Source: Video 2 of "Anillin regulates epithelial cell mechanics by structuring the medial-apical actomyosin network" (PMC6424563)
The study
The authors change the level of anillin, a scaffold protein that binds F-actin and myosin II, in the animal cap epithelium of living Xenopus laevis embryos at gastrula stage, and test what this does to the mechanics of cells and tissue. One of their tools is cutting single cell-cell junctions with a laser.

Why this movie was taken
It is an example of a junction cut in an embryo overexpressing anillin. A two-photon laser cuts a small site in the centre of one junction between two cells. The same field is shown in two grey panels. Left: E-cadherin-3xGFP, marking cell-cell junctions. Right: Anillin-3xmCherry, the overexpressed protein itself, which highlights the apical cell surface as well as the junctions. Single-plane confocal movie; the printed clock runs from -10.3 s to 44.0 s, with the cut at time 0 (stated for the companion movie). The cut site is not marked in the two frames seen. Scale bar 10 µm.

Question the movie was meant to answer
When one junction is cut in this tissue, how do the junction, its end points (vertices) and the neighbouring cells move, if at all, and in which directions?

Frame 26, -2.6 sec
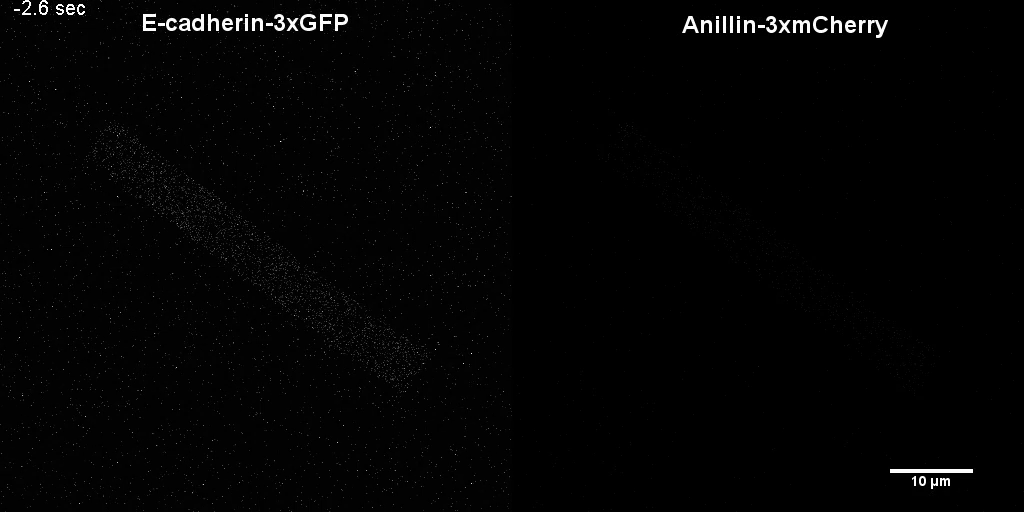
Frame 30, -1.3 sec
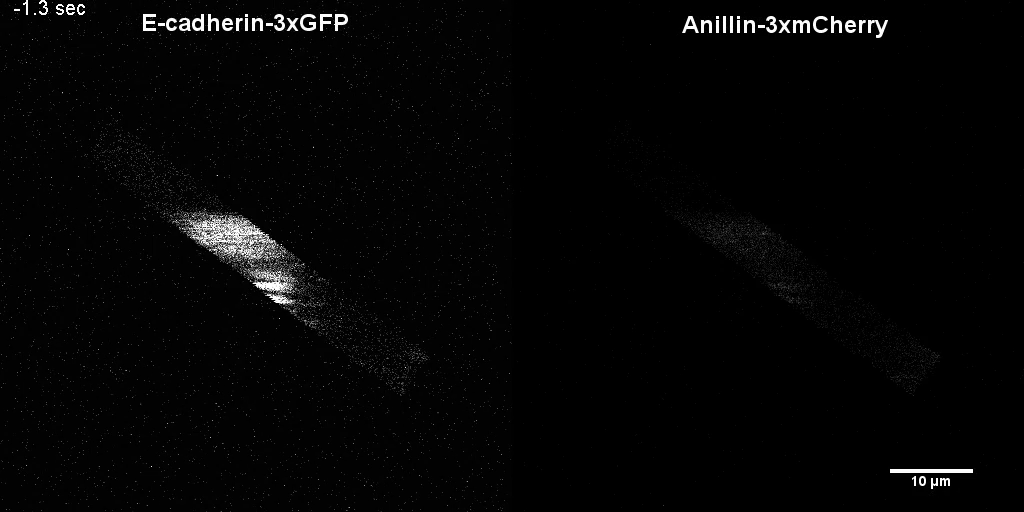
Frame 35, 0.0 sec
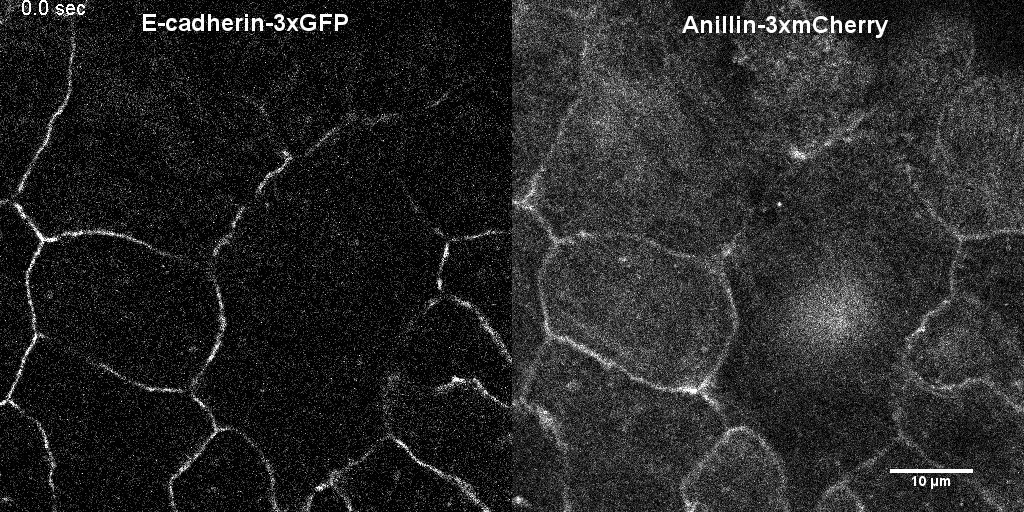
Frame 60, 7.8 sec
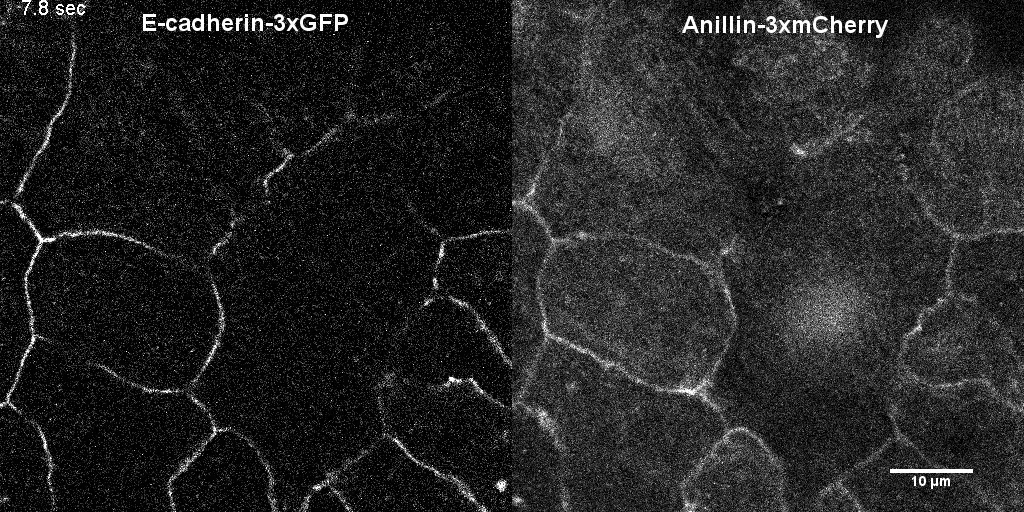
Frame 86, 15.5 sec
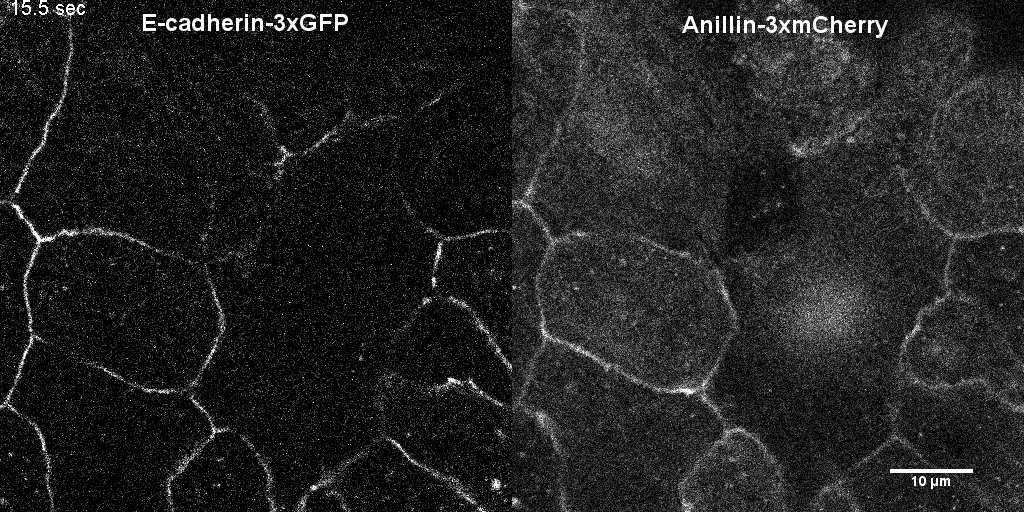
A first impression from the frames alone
Delayed unzipping: the contact stays nearly in line for about 5 s, then peels apart sideways. Seen: at 0.0-5.2 s the E-cadherin fragments keep one course. At 6.5-7.8 s the stumps splay, and by 15.5 s an anillin-poor patch about 10 µm across has opened while the end vertices have barely parted. Known: simple viscoelastic recoil after a junction cut is fastest at the start and then slows. Inference: this looks more like crack growth, with a small flaw held by remaining adhesions until peeling load from the two apices exceeds bond strength. The laser would then start a tear whose speed reports cohesion as well as tension, so vertex recoil alone would miss the main response. Some early motion may lie in the unreadable frames, and incomplete severing could also cause the delay.

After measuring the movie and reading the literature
Cut cell contact tears open at increasing speed
In one movie of one cut, two frog cells do not wait and then let go: a small gap is there at once, lengthens slowly and then faster along their shared border, and the border peels apart while its end points move little until the tear reaches them.

Two limits come first. This is one cut. And the tests that would separate peeling under load from a cut that was only partly made (laser dose, depth stacks, faster imaging, force) cannot be run on these files.

The reader saw a contact that holds for about five seconds and then unzips. The unzipping is real in this movie; a strict wait is not. About thirteen independent images cover the period. The first after the cut already shows a 1.8 µm gap in E-cadherin. The gap is flat for two images, 3.0 µm at 5.2 s, 5.7 µm at 10.3 s and spans the junction at 15.5 s. Its speed rises about fivefold, from 0.20-0.24 to 1.23-1.29 µm/s, at all four thresholds tried, and smooth growth fits better than a lag followed by a line. The anillin-poor hole does not grow for the first three images, so a brief hold of two to four seconds cannot be excluded.

From 6.5 s the stumps fork into two faint lines. The hole is about 92 µm2 at 15.5 s; five uncut sites reach at most 3.2 µm2, and focus is steady to 18 s. The end vertices part by about 0.7 µm up to 14.2 s. They seem to part further once the tear reaches the lower fork, but tracking is weak there.

The likely cause, not tested, is that two apical surfaces pull sideways on a flawed contact and peel it faster as less of it is left. Partial severing or a wound-triggered contraction could add to this.

Other cuts do not make it a rule. With the same script, 0 of 4 measurable cuts in videos 1 and 8 speed up as strongly. Jasplakinolide and one control speed up mildly, the other control slows, and the other overexpressing junction goes slow, jumps, then slows. The knockdown cut could not be measured. So no link between anillin and opening speed is shown here.

The paper already holds the core. It uses this movie for lost adhesion and recoil perpendicular to the junction, outlines this hole, counts peeled stumps with no significant difference between control and overexpression, and says that vertices in some cells move only after peeling beside them, with another overexpressing example. Cracks that follow cell contacts are also known in stretched cell sheets. What remains is the opening speed in one junction, which the figures I opened do not plot: a detail worth measuring across the authors' existing cuts, not a new finding.

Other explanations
1. Incomplete severing, remaining bonds failing later. For: flat gap for the first two images and hole area not growing for three. Against: gap present at once. No dose series, so not excluded; about 0.3 as a contributor.
2. Ordinary viscoelastic recoil, fastest at time zero. Against: gap speed rises about fivefold at all four thresholds. For: a small immediate vertex step, 15.2 to 15.6 µm. About 0.1 as the main account of the gap.
3. Focus drift or bleaching. Anillin dims in steps, but uncut sites stay at 0-3.2 µm2 and the far junction is steady to 18 s. About 0.03.
4. Laser bubble or bleached spot. Could make the first 1.8 µm gap and bright specks, not later growth with forks. About 0.15, first images only.
5. Wound-triggered contraction raising the pull after seconds. No marker here; untested; about 0.15 as a contributor.

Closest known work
PMC6424563, the source (opened in passages, plus figures): same junction, peeling, loss of adhesion, small vertex recoil, and order (peel first, vertex later). Left over: opening speed over time in this one cut. PMC11525174 (opened in passages): stretched or calyculin-treated monolayers crack along cell contacts, cells peel apart, fronts alternate rapid propagation and pauses, rupture modelled as collective bonds. Same kind of junction fracture; differs in scale, load and no single-junction cut. PMC9240675 (not opened): theory of peeling of bonded membranes. PMC6218008 (not opened): image analysis of cracks between plant cells.

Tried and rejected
Strict 5 s lag: rejected, though a flat first 2-3 images remain. Strong acceleration as a trait of raised anillin: not supported (0 of 1 other overexpressing cut; 0 of 4 other cuts). My first statement that other cuts are all near-linear or slowing was too strong: with the same script on every cut, 2 of 4 accelerate mildly. Knockdown gap: measure failed. Perpendicular widths at fixed positions: too noisy for onset times. A second gap script lost the path after about 14 s. Vertex tracking after 15.5 s unreliable. First tracking script crashed, rerun.

